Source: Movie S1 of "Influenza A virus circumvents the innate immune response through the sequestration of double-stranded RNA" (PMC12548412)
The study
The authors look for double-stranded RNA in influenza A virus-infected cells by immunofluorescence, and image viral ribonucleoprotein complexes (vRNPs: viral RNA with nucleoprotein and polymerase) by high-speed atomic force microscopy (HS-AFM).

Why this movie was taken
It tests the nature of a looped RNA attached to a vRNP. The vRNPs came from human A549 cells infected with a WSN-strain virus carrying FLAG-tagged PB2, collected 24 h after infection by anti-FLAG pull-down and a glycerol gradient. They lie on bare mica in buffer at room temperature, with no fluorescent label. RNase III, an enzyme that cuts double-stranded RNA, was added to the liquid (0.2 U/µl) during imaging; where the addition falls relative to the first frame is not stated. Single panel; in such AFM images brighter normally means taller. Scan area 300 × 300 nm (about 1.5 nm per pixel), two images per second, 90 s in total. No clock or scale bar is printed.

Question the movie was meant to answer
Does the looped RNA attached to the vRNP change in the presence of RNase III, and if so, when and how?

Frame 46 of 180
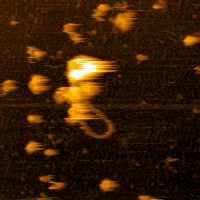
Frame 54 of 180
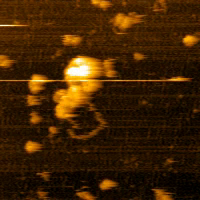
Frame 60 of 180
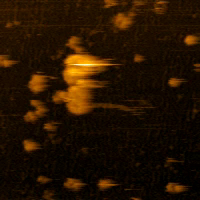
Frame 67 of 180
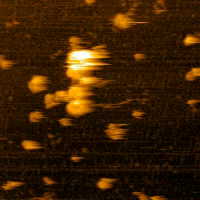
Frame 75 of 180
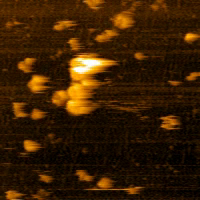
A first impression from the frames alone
The loop opens once, inside one arm, leaving a short stub and a long tether. Seen: a closed loop persists to about frame 58, a particle lies across the upper arm at 59, and the loop is open at 60. Afterwards a thread of 25-30 nm at mid-rod and a tether of about 85-95 nm are both present (62, 67, 87, 101). Together they roughly equal the earlier visible contour of 110-120 nm. This fits one break within the arm with little RNA lost. Known: RNase III cuts duplex RNA and should spare RNA coated by nucleoprotein. Inference: this is a single duplex cleavage, although a tip break leaves the same products.

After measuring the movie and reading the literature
Viral RNA loop breaks inside one arm
In one molecule filmed with an enzyme that cuts double-stranded RNA, an influenza RNA loop opens between two consecutive images, leaving a short and a long piece on the two old attachment sites, and about 50 seconds later the long piece loses roughly half its length.

What cannot be tested comes first: this is one loop, with no enzyme-free or dead-enzyme movie and no force record. The geometry is seen; the cause is inferred.

The observation stands. The loop is continuous through frames 54-59 and open at 60, half a second later. Between 56 and 57 it swings from below the rod to its right side, so its arms leave the rod at mid-height and at the lower pole. Frames 57-59 are thus directly comparable with what follows. Afterwards a short thread lies on the old upper arm and a long one on the old lower arm, within one or two pixels.

The stub is more than scan smear: it slopes, has a plateau where smear falls smoothly, and later is a clear thread to a particle. An automatic stub score could not separate it from the mid-rod lobe before opening. The stub is about 24-30 nm and the tether 84-90 nm; together 108-120 nm, against 103-123 nm for the loop. Release of one end would leave one thread of loop length and no stub. A tip break would leave near-equal arms, so the first reader's remark that it leaves the same products is too cautious.

A mobile particle touched the upper arm near the break in 57-59, but contact is a poor predictor. Over the movie I counted about ten contact episodes, and only two came just before a loss. The particle may be RNase III, but that is not shown.

'Once' is true only for the stated frames. At 157-160 a particle lies on the tether with thread beyond it; from 161 about 40-50 nm remains, also in frames where the particle is off the thread. This is probably a second cut.

RNase III cutting duplex RNA at an internal point is the best explanation (about 75%). Mechanical rupture is the main rival (about 16%). Movie S2, without RNase III and at raised force, shows a loop that stays connected, but NS1 and a different preparation make it an imperfect control.

The paper reports the opening between 396 and 397 s, not the stub, break position or second loss in the passages read. The same group's 2021 paper, which I opened, already describes RNase III cutting these loops on binding and then shortening them. What remains new is one measured example on a vRNP from infected cells: internal break, two products, and a long interval before the second loss.

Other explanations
1. Tip force or particle collision tears the loop, about 16%. For: swing and rod rearrangement just before opening; most contacts harmless. Against: Movie S2's loop survives raised force (imperfect control). Untested here.
2. One end released from the vRNP (RNase A-like or spontaneous), about 4%. Against: one thread of 105-123 nm would be expected; instead an 84-90 nm tether and a stub on the old upper arm.
3. Stub is only rod smear, about 3%. For: my stub score already exceeded threshold in about half of frames 14-50, before opening. Against: slope, plateau, later rod-to-particle thread.
4. Break at the loop tip with RNA loss, about 2%. Against: products about 1:3, not equal.

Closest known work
PMC8271009 (opened; text and legends, not its movies): same laboratory, HS-AFM of looped RNA from in vitro synthesis. RNase III 'immediately digested the RNA' on binding, 'further shortened by sequential binding of more RNase III molecules'; RNase A detached one end, which straightened. Same: internal cut, then shortening. Left as new here: a vRNP from infected cells, both products measured on their old tracks, and about 50 s between losses. Enzyme 0.2 rather than 0.02 U/µl.
PMC12548412 (opened): source. PMC5681550 (abstract only): Cas9 cleavage by HS-AFM, a general precedent.

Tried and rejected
Automatic tether-tip tracking failed (medians 2-24 nm on tethers visibly about 85 nm); numbers discarded, lengths read from grids. Stub ridge score confounded by the mid-rod lobe before opening. Column occupancy and beyond-particle pixel counts were insensitive; a check does not itself show the second loss, which rests on images. Automatic contact detection missed visible contacts, so contacts were counted by eye over nearly all frames. No repeated frames; largest jump is 2 to 3, when the rod turns. Particle counts, 11-18 per frame, show no step marking enzyme addition. The earlier headline that the cut lay where a particle touched was withdrawn as a causal claim after the contact count.

